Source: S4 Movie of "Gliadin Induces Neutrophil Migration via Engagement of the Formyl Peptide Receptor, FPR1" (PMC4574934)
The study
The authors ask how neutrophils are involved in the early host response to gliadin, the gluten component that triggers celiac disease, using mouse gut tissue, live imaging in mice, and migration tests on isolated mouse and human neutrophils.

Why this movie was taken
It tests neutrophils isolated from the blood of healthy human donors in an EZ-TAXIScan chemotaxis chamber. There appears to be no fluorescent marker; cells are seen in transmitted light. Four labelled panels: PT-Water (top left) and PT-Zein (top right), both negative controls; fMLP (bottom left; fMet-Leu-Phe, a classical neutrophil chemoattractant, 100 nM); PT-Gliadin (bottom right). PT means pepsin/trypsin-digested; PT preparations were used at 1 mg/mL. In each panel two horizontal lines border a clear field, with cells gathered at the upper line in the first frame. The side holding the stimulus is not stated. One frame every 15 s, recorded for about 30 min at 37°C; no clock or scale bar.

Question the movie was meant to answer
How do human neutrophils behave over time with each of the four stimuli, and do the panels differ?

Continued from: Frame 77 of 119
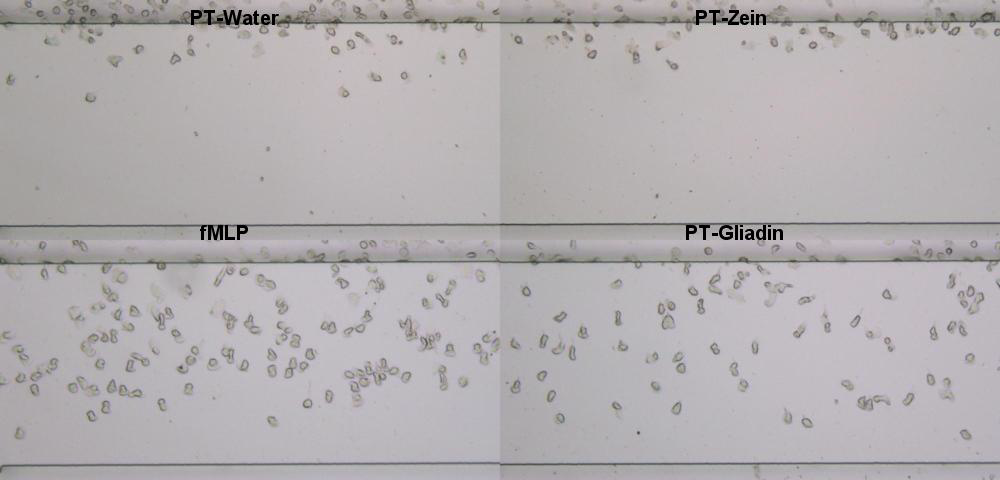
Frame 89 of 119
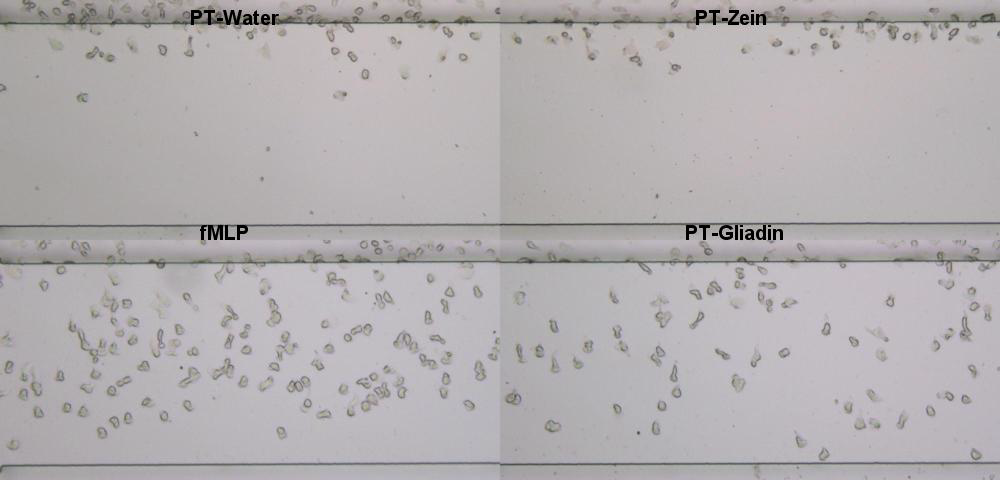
Neutrophils facing PT-gliadin have nearly crossed the channel, many still following a direct course. Over 180 s, many of their front cells gain about one and a half cell lengths, and the fastest over two, while fMLP leaders gain about one. fMLP receptors may be nearer saturation or desensitization, or crowding may hold those cells back; the gap is too uneven to rank the stimuli. Two gliadin cells now stand just short of the far border, one of them stalled there for about a minute.

The gliadin leader that had drawn in its spread front stays where it compacted and is overtaken. Retracting a spread front therefore did not restore migration, and it probably has not rebuilt a lasting polarity. The three bunched gliadin leaders separate as they advance, while two other pairs meet and overlap. The fMLP clump stretches into an oblique chain, then loosens. Contacts thus keep forming and breaking, without stable swarming.

The fMLP cell that rounded up ahead of its tail stays compact and stationary. My anchoring explanation was therefore incomplete: it probably also lost polarity.

PT-water leaders mostly drift sideways or stall, and PT-zein cells creep less than half a length.

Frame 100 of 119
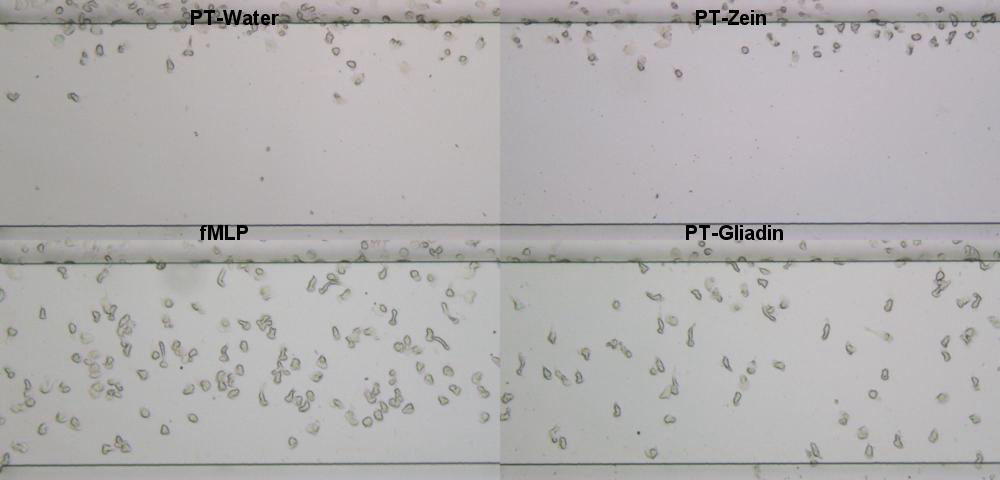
The first neutrophils facing PT-gliadin now complete the crossing, so the response carries them the full width of the channel. Over 165 s, one leader reaches the far border and is joined by the cell behind it. The neighbour that had stalled just short of the border turns and stretches its front over it, and by the end the cell at the border also overlaps it. The edge is thus no complete barrier, and the stall may instead reflect reorientation or saturated receptors. Another front cell gains nearly two cell lengths, while one nearby barely moves, so persistence still varies.

Many fMLP neutrophils gain about one length, and a few also approach the border. Three adjacent front cells advance together, so close contact does not necessarily slow them. Behind them, one neutrophil stretches into a long, bent shape with little advance, probably held at its rear. An overlapping gliadin pair separates as one member elongates forward, again favouring transient contact.

One PT-water cell gains just over a length, while the former leader drifts sideways. A few PT-zein cells creep about half a length, but zein draws no wave of cells.

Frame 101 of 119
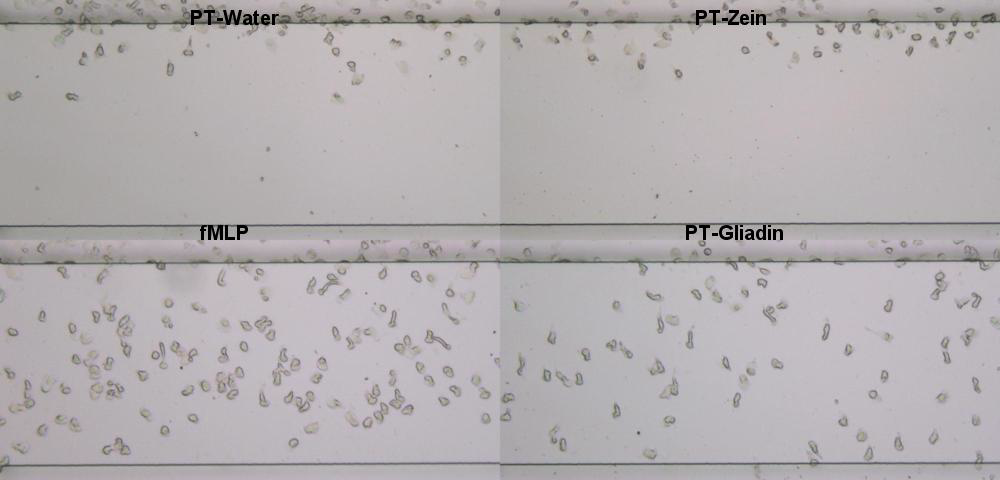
Neutrophils in fMLP and PT-gliadin mostly remodel their outlines over these 15 s, with very little net advance. At the recent pace of roughly one cell length in two to three minutes, only about a tenth of a length would be expected, so this is no sign that migration has stopped.

Shape changes faster than position. One front fMLP cell broadens sideways with almost no forward gain, while another further back loses its pointed extension and becomes compact. Probably actin-driven protrusions form and withdraw within seconds, and the body moves only when adhesion and rear contraction follow. The long, bent fMLP neutrophil keeps its extended part and hardly shifts, which still fits a held rear.

Two gliadin cells remain astride the far border, one with its front well across, so the edge can be crossed and a pause there need not mean a physical block. The PT-water front cells shift slightly sideways and PT-zein cells hold position; the contrast between panels is unchanged.

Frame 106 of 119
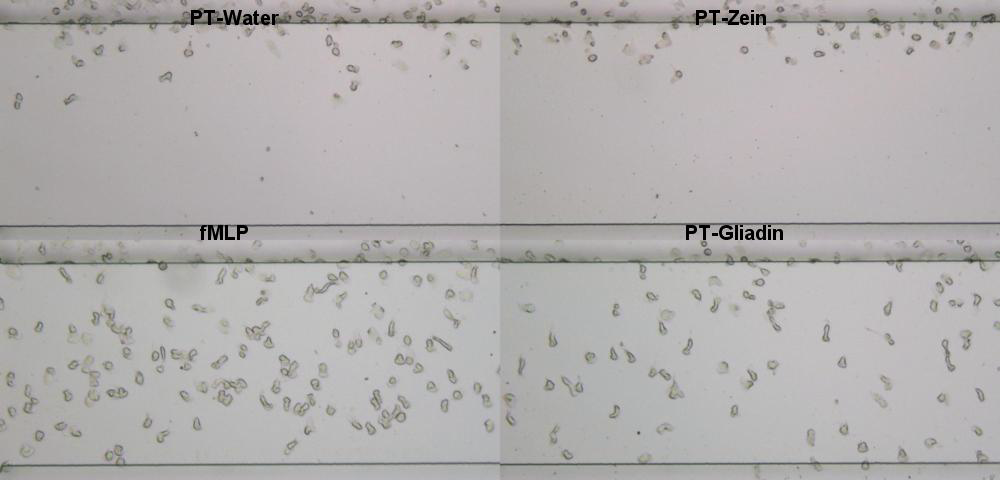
Neutrophils facing PT-gliadin now leave the channel: over 75 s, the cell at the far border carries most of its body across, and a second follows alongside. Other front cells gain roughly half to nearly one cell length. Crossing is not one-way, however. The cell that had stretched its front over the border draws it back inside, and the follower that had met the first crosser withdraws by about a cell length. The border is therefore passable, and these reversals fit weak steering where the stimulus is high or flat. Further back, neighbours line up end to end, either following one another or sharing a path.

The foremost fMLP neutrophil and one of the three adjacent front cells also reach the far border. Many others gain only about half a length, and two mid-channel groups tighten into overlapping clumps. Given earlier reversals, transient adhesion or crowding remains more likely than stable swarming. The long cell straightens but hardly moves, so its rear may still be held.

One PT-water cell elongates and creeps about half a length. PT-zein cells stay near the border, so their sparse motility still produces no wave.

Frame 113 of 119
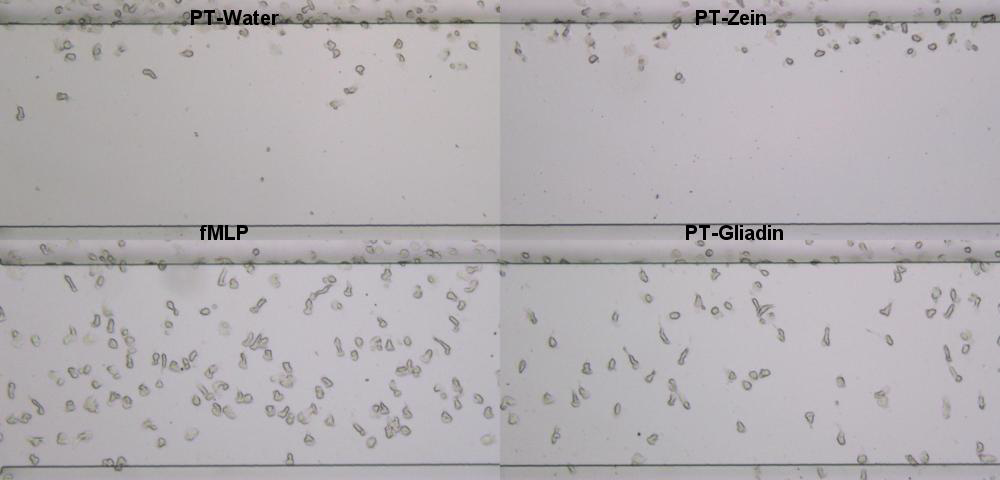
Neutrophils facing both stimuli now go beyond the end of the channel. Over 105 s, the two gliadin cells already on their way move clear of the far border and a third crosses, while others gather just inside. The foremost fMLP cell also crosses, and several more stand at or astride the border. Both cues therefore carry some cells all the way through. Behind the border, gliadin front cells are uneven: some gain close to one length, while many, including one elongated mid-channel cell, barely shift, so persistence still varies.

Many fMLP neutrophils gain half to one length. One mid-channel clump opens into side-by-side elongated cells, while another stays packed, again favouring reversible contacts. The long, bent cell remains stretched with little advance, as if still anchored.

One PT-water cell gains about a length and another crawls sideways, consistent with undirected motility. PT-zein cells mostly reshape near the border, so neither control reproduces the sustained crossing seen with fMLP and gliadin.

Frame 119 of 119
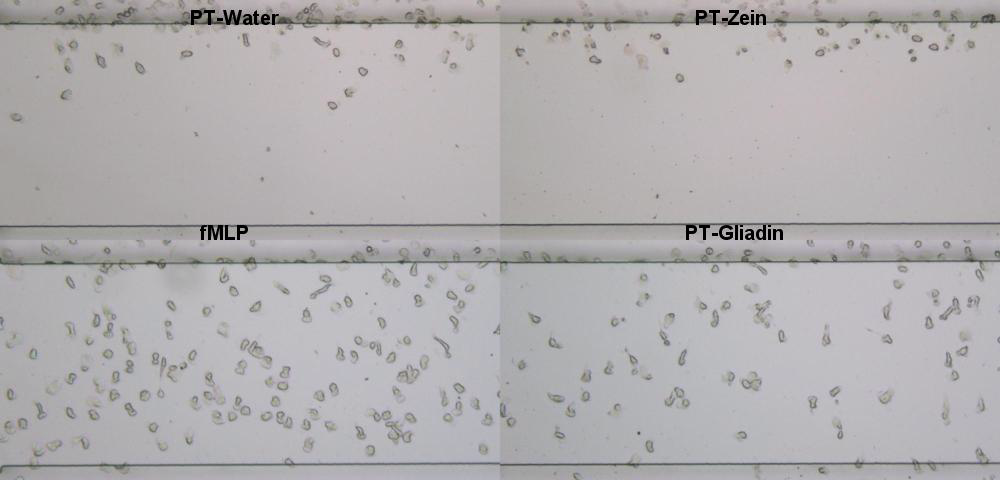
Neutrophils facing PT-gliadin keep reaching and crossing the far border, and several more in fMLP, including a touching pair, slip onto or past it. Steering is looser at the end. Over 90 s, many front cells in both panels gain less than half a cell length, and one gliadin cell near the far side backs up by about a length. Three or four gliadin cells also draw into a tight mid-channel clump. A flattened gradient or desensitized receptors would fit, as would local attraction. The long, bent fMLP cell stays stretched in place, probably still anchored.

One PT-water cell gains about three-quarters of a length while the elongated one turns and drifts back; the PT-zein front cell holds position. These neutrophils can move, but few sustain a course.

Gliadin digest thus drives isolated human neutrophils across much as fMLP does, with fewer cells, and no gut tissue is needed. The one-way advance suggests chemotaxis, but without a uniform-gliadin control, some chemokinesis is possible. The receptor remains unknown here.

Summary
Human neutrophils crawl by extending an actin-rich front, usually toward a receptor-sensed cue, while myosin contracts the rear; these parts are known from other work and unlabelled here. At 0 min most cells sit at the start line, with more already inside the fMLP channel. By about 2 min, fMLP and PT-gliadin cells advance together, and followers keep entering behind them. Leaders in both panels pass mid-channel by about 9 min. Their pace varies: about 0.4 cell length per minute at first, about 0.65 or more between 6 and 9 min, then about 0.4 again, with gliadin recovering for a time around 13–14 min. Cells in the controls also change shape faster and slower at these times, so temperature or uneven frame timing probably contributes. Neutrophils then differ more: some hold course, others stall, turn, flatten or stay stretched behind an apparently anchored rear, and contacts form and break. PT-gliadin leaders reach the far border by about 23 min and cross it at about 26 min; the first fMLP cell crosses by about 27 min. A few PT-water cells wander almost to mid-channel, while PT-zein cells stay near the start and the furthest gets little more than a quarter of the way.

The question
The panels clearly differ. fMLP and PT-gliadin each draw many neutrophils across the channel in one direction (frames 10, 30, 59, 89), and some cross the far border (frames 106, 113, 119). In cells followed for 12 min or more, net forward travel is about 0.8 of the path in fMLP and gliadin, against about 0.4 in PT-water and 0.3 in PT-zein, and forward speed is about four to six times higher. By the end some 50 fMLP cells and roughly half as many gliadin cells are beyond mid-channel, and no control cells. fMLP recruits more cells, but it also began with more inside, and the leaders' speeds are too alike to rank. PT-water and PT-zein show limited motility and no wave, so neither the digestion reagents nor digested protein in general explains the gliadin effect. The movie thus answers how cells behave clearly, but the mechanism only partly: one-way advance favours chemotaxis, yet there is no uniform-gliadin control or receptor test, and only one field per stimulus.

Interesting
1. The tempo of all four panels, controls included, rises at about 6.5–9 min and falls afterwards, and cells jump together in one frame step near 15 min. A fading gradient or desensitized receptors would not change the controls, so uneven frame timing or chamber temperature is more likely. I am fairly sure of the shared change, unsure which cause. Test: log frame times and stage temperature, then ask whether any slowing specific to stimulated cells remains.

2. Neutrophils repeatedly clump and separate (frames 59–89), and a tight gliadin group forms at the end. This could be crowding, Mac-1 adhesion or LTB4 relay. The reversibility is well supported; the cause is not. Test: vary cell density, block Mac-1 or the LTB4 receptor BLT1, and track contacts.

3. PT-water cells wander further than PT-zein cells (frames 59, 119). Zein peptides might increase adhesion or dampen basal motility, or loading may differ. My confidence is low with one field each. Test: count entered cells in matched replicates from several donors, and measure speed and adhesion in uniform zein.

